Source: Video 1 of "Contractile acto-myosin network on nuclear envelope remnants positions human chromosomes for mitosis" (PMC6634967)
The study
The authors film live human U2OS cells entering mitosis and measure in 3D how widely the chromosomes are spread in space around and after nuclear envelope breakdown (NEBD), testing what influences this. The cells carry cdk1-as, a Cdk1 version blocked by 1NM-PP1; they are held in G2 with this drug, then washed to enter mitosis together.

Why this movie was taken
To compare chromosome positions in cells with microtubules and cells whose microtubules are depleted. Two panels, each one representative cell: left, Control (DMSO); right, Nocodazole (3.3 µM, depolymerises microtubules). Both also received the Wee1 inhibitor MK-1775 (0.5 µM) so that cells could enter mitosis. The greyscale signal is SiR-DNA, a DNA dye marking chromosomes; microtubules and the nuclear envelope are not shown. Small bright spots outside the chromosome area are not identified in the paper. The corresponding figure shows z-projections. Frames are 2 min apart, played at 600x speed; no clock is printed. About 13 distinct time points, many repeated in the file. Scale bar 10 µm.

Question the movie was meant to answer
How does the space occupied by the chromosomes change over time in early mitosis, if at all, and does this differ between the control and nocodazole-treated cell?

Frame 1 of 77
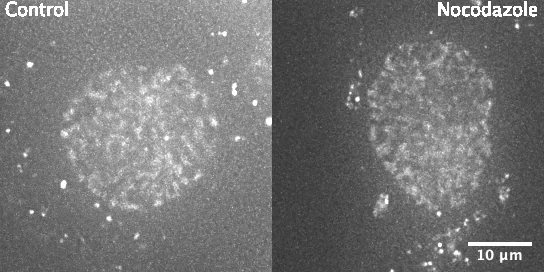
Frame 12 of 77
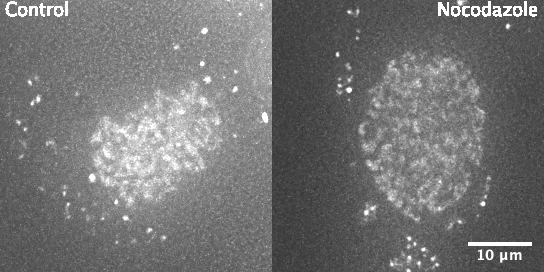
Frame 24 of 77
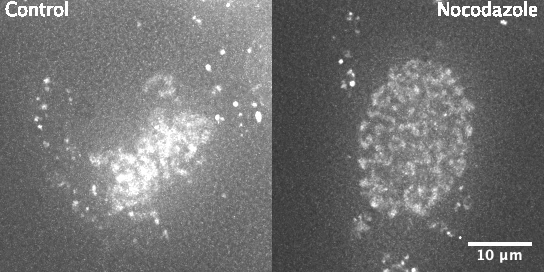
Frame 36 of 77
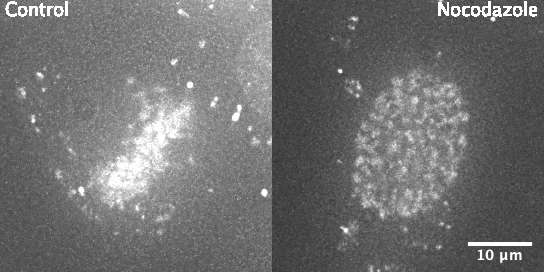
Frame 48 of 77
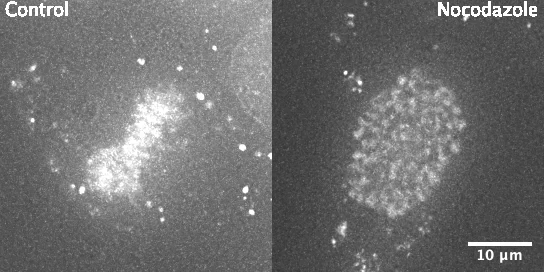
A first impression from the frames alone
Control compaction is along one axis from the start; nocodazole contraction is nearly shape-preserving. The control mass keeps its long axis almost unchanged (about 24, 22, 21, then 20 µm), while its short axis falls from about 23 to 15, 9 and then 5 µm at the waist. The nocodazole territory goes from about 19 by 27 to 13 by 18 µm, so its aspect ratio barely changes. Microtubules may therefore set the direction of early gathering even in the first 4 min, before a plate is recognisable. Part of what looks like early shrinkage in the control could already be spindle-axis alignment. Early directionality also hints that the poles were already separated at NEBD.

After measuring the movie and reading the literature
Early chromosome gathering is lopsided in control cells
Just after the nuclear envelope breaks down, the chromosomes of the control cell narrow mainly in one direction while those of the cell without microtubules barely change outline in the first minutes, a difference the authors already show and explain, and which is less clear once cells are compared at equal shrinkage.

Chromosomes must be gathered after the nuclear envelope opens. The first reader saw the control mass in Video 1 narrow in one direction while the microtubule-free mass shrank without changing shape, and asked whether microtubules set a direction from the start.

Two results limit the answer. By 4 min the nocodazole outlines had lost under 10% of their area, while aligned controls had lost 31-72%; and when cells are compared at equal area loss, one of two nocodazole cells is also uneven (anisotropy 1.26-1.39, near control 1's 1.37). Direction and amount of contraction are therefore confounded.

For the two cells of Video 1 the description is right. The control starts almost round (aspect ratio 1.1) and reaches 1.5 by 4 min, narrowing to 0.66 in one direction and 0.91 in the other. The nocodazole cell, after removing adjacent debris, stays at 1.36-1.51 for 24 min while losing more than half its area. At equal time, 3 of 3 aligned controls are more uneven at 4 min (1.19-1.44) than 2 of 2 nocodazole cells (1.02-1.15). But the second nocodazole cell later lengthens, and in the Video 4 control both axes shrink strongly.

Cause is not seen. Video 1 has no pole marker. In the single usable pole-marked control, Video 7, early narrowing is slightly greater along the poles than across (0.80 against 0.85), and the estimated axis wanders from 124° to 176° around a pole axis of 157°. A myosin-inhibited cell with microtubules is directional at 4 min whereas one without microtubules is not, one cell each. These fit centrosomes denting the envelope remnant; they do not exclude early chromosome attachment.

The source paper has this. Figure 1-figure supplement 4 shows 3D hulls of the same cells, uneven in the control at +4 min and little changed in outline in nocodazole, and warns that the control gains height as it narrows. The text attributes the smaller +4 min volume, in that very image, to compression by inward-moving centrosomes and calls the nocodazole arrangement spherical. Separated centrosomes at breakdown are plotted. Supplements 3 and 5 confirm microtubule loss and near-constant chromosome mass.

Nearest later work tracks kinetochores relative to poles. What remains is measuring direction in 3D at equal volume loss, which these movies cannot do. Conclusion: a real feature of these cells, partly general, already shown and explained by the authors; low interest.

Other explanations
1. Amount, not direction: uneven shrinkage grows with contraction whether or not microtubules are present, and controls simply contract sooner in projection. For: matched-area test in the Video 6 nocodazole cell. Against: the Video 1 nocodazole cell keeps its AR through more than 50% area loss. About 25%.
2. Early chromosome-spindle attachment and plate formation rather than envelope compression. For: final plate axes continue the early trend in Video 1. Against: no plate and a wide body at 2-4 min. Not separable without kinetochores or envelope marker; about 25%, overlaps the preferred cause.
3. Projection or tilt. For: hull height changes in z. Alone unlikely, about 10%, but it exaggerates area loss.
4. Starting nuclear shape. Video 5 is notched with AR about 1.4 at NEBD; not the case in Video 1.
5. Segmentation. Debris did create false anisotropy in the raw nocodazole mask; after cleaning, results hold across three thresholds for Video 1.
Percentages are overlapping judgements.

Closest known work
Nearest: PMC6634967 (source, opened): same cells, shapes and proposed cause; left over is only a direction measurement. 
PMC13258745 (opened in passages): same network pushes peripheral and polar chromosomes inward, kinetochores tracked relative to poles; no chromosome-cloud shape in the passages read.
PMC10791920 (opened in passages): centrosome axis relative to nuclear axes at envelope permeabilisation; U2OS fail to place centrosomes on the shortest nuclear axis; no compaction measured in the passages read.
PMC7262599 and PMC5832872: search abstracts only; prophase perinuclear actin and centrosomes, and the prometaphase rosette.

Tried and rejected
First masks merged a neighbouring nucleus (Video 6) and debris (Video 1 nocodazole); redone. Raw 0.82 by 0.99 shrinkage of the Video 1 nocodazole cell vanished after debris removal. Picking the most-shrunk direction after the fact is biased: Video 6 nocodazole (0.93 by 1.01) and Video 5 control (0.87 by 0.95) then differ by the same 0.08, so I added second-moment strain and an area-matched comparison, which weakened the claim. Video 4 LINC-DN dropped because of bright rings. The Video 7 LINC-DN mask was redrawn: 19.8 to 16.6 µm along the poles and 21.2 to 19.0 across. Shape preservation as a rule without microtubules rejected (1 of 2). Searches for two remembered papers did not return them; not cited.

